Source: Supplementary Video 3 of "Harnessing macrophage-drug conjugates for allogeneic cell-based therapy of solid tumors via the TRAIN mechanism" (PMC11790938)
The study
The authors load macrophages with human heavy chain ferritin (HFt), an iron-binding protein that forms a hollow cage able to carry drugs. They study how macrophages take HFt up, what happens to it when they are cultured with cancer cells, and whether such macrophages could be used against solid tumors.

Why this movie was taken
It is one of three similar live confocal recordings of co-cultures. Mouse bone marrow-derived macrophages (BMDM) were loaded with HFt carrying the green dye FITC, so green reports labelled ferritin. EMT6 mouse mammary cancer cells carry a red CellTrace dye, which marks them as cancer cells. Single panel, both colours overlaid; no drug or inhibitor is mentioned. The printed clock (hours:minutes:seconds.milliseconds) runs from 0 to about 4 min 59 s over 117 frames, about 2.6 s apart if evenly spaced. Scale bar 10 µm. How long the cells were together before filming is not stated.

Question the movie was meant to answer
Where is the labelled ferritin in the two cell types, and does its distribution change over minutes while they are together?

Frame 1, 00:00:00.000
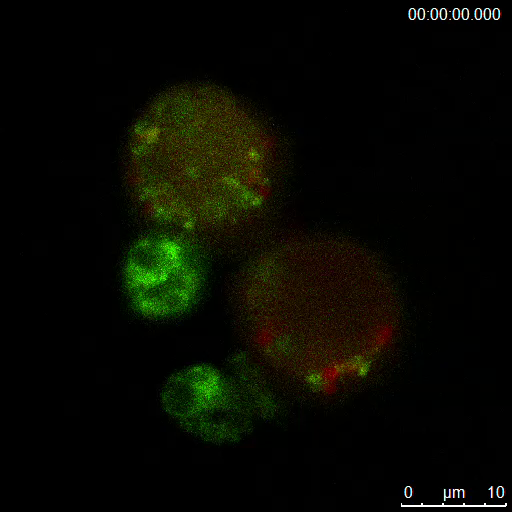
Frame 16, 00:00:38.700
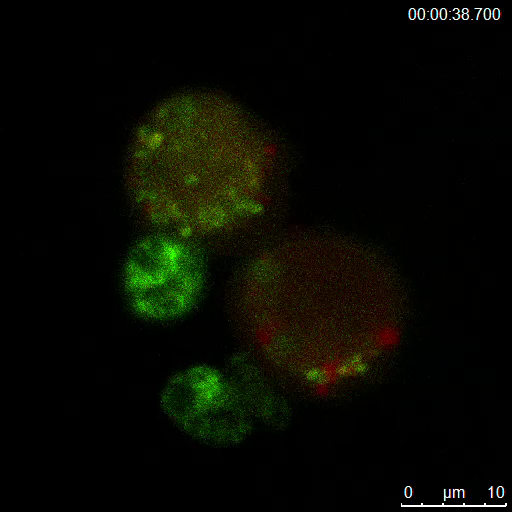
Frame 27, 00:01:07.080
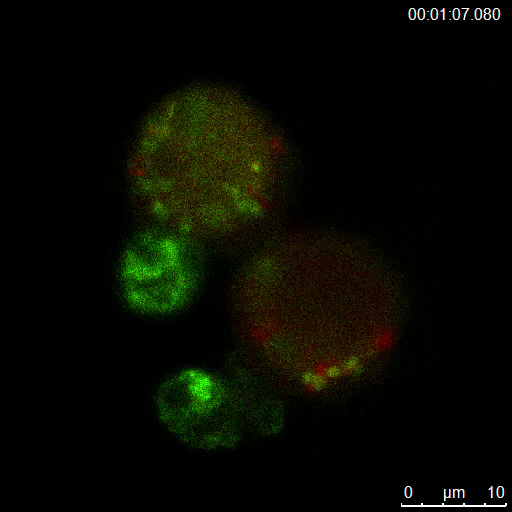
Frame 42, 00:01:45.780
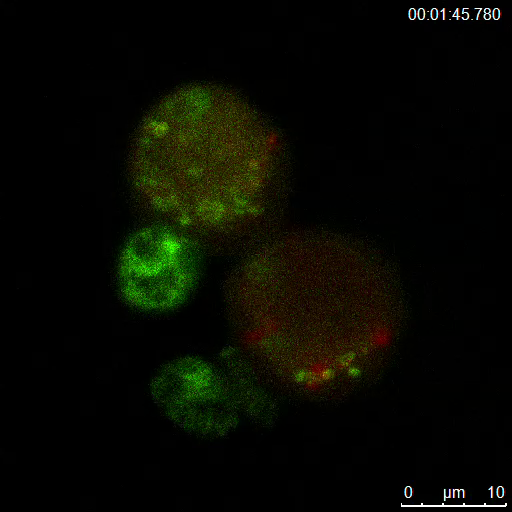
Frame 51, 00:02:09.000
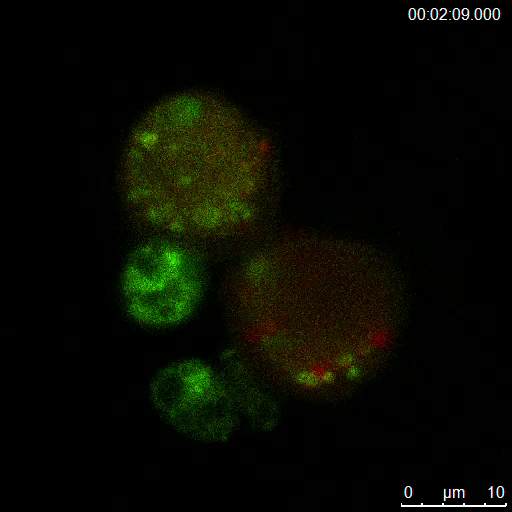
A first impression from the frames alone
Diffuse FITC signal rises in both cancer cells while CellTrace stays level or falls, with no vesicle seen crossing. Seen: the earlier notes measured a rise of about 25-30% in diffuse FITC-channel signal in both cancer cells, while CellTrace in the same areas stayed flat or fell slightly. The spots come and go with cell level, but this background does not follow them. Inference: a focus change or CellTrace bleed-through should move both channels, so this is probably a real gain. Ferritin or its dye could be entering by many small carriers below resolution, or label could be escaping from endosomes into cytosol. FITC dequenching as compartments lose acidity, free dye, and light-induced autofluorescence would look similar. Cytosolic arrival would matter for drug delivery.

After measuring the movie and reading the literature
Diffuse green label fills filmed cancer cells
In all three movies, the cancer cells beside macrophages carrying green-labelled ferritin gain a smooth green haze on top of their green spots, once in a sudden rise, but no control shows whether this is ferritin, freed dye or an effect of the laser.

What cannot be tested comes first: there is no film of cancer cells alone, with unloaded macrophages, or with dark intervals, and no marker of vesicle damage, viability or pH. Cause and identity of the signal are therefore inference.

The observation holds. Green between the spots rises in 5 of 5 cell recordings across 3 of 3 movies. Because Videos 2 and 3 look like the same group of cells, this is probably three cells in two fields. In the main movie the rise is 15-17% by median and 23-29% in the dimmest fifth, while CellTrace falls 2-7%. Focus disturbs the upper cell, but the trend survives correction, and the surroundings do not brighten.

Video 2 shows the stronger, apparently earlier phase: cells already holding green spots start with black interiors and fill over five minutes with red flat. The black start is partly display clipping. In Video 1, one cell creeps upward for nearly eight minutes and then rises from 22 to 38 in about 19 seconds. Five sampled places start within about five seconds of each other; red changes only about 3% and the macrophage keeps its trend. No other trace has such an event.

The gain at that event is several times larger than the green lost in the plane from spots, macrophage and debris; Video 2 shows the same shortfall. Unquenching on release from vesicles would explain it, as would a source outside the plane. Published endosomal releases look similar (PMC9968291; PMC3056768). But no vesicle is seen to burst, and fluorescein alone released poorly under light elsewhere.

Photoconversion of CellTrace remains a rival. The abrupt rise and the unequal cells of Video 2 speak against it, yet green does follow red brightness in some cells. Importantly, the paper's own Supplementary Fig. 13a, with AF488-ferritin and EMT6 on another microscope, shows no obvious haze over eight minutes, and later confocal panels are mostly punctate. The haze may belong to FITC or to these filming conditions.

The paper partly has this: Supplementary Fig. 10i plots whole-cell FITC rising in 4T1 cells, and Fig. 5b shows the haze. I found no text on it; transfer is described as vesicular. The sober lesson is that a whole-cell intensity curve from such films mixes vesicles with a diffuse part of unknown origin. Dark intervals, unloaded macrophages, a pH-insensitive label and a galectin reporter would decide.

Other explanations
1. CellTrace photoconversion or light-made autofluorescence (about 25%). For: haze grows while filming; far-red dyes can photoblue (PMC11543600; product 20-100 times dimmer at 488 nm); green tracks red brightness in the upper Video 3 cell and at the end of Video 2; CellTrace type in the movies unconfirmed. Against: Video 1's abrupt rise with red nearly unchanged; two cells under one scan in Video 2 gain 28 v 7 with red only 1.6-fold different; the reddest pixels of the lower Video 3 cell are less green (15 v 23-25) at the start, though not mid-movie (40 v 28); in Supplementary Fig. 13a Far Red is gone by 2 min with no obvious green gain (different microscope, and it may have been bleached or not re-imaged).
2. Many unresolved carriers, bridge or gap junction (about 15% as main cause). For: Video 1 macrophage green falls 181->91; in Video 2 the cell beside the bright macrophage gains most. Against: bleaching also explains the fall; no macrophage step; no front from the contact side.
3. Cytosolic pH rise brightening FITC already there: not excluded.
4. Dying, permeable cell: not excluded.
5. Focus, glare, gain, display: not the main cause, but focus contaminates the upper cell, and display clipping (68% and 92% of pixels at zero in frame 1 of Video 2) makes onset time and fold change there unreliable.

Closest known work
Nearest: PMC9968291 (opened, passages): sudden cell-wide rises of labelled siRNA, spreading over about 20 s, tied to galectin-9. Same look and tempo as the Video 1 event; there the escape was shown, here it is not; cargo and route differ.
PMC3056768 (opened): light sends TMR-TAT from endosomes into the whole cell within seconds, with cell damage. Same spots-to-haze change under imaging; other dye and carrier, no donor cell.
PMC5766568 (opened): TMR and AF555 conjugates escape under light, co-endocytosed FITC-dextran follows; fluorescein bleaches and AF488 stays put. Cuts both ways.
PMC11543600 (opened): photoblueing of far-red dyes; supports a rival.
PMC5548799 (opened): breast cancer cells take up FITC H-ferritin directly, with cytosolic and nuclear delivery claimed; no macrophage donor, no minute-scale live haze.
PMC11790938 (source, opened): whole-cell rise plotted, no spot/haze split.
PMC13402336 (abstract only): supercharged ferritin for cytosolic delivery.
Left as new: a diffuse component, separate from spots, in recipient cells of loaded macrophages, with one abrupt rise in one cell.

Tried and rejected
Abrupt rise as a general feature: sought in all 5 cell traces, found in 1 (Video 1, +18.0 in 19 s against a median of 0.6). Upper Video 3 jump moves with red, so focus. A 10 s duration I first gave for the Video 1 rise was wrong: the time step is 1.6 s per kept frame, so it is about 19 s to 38 and 30-48 s to 90%.
Vesicle mass balance: fails in Video 1 and in Video 2, where spot excess changes +2k (upper) and -22k (lower) while total green gains 428k and 99k. This goes against simple release of visible spots at constant brightness.
Macrophage drop at the step: one threshold mask showed about 4%; a tracked core disc showed none.
Glare, global gain: rejected. Repeated frames: none in the main movie; near-duplicates in Video 1, new image about every 3 s.
Light versus elapsed time between Videos 2 and 3: gap and gain unknown (28->46 with red 35->45), cannot be separated. Nuclear entry: no nuclear stain, claim dropped.

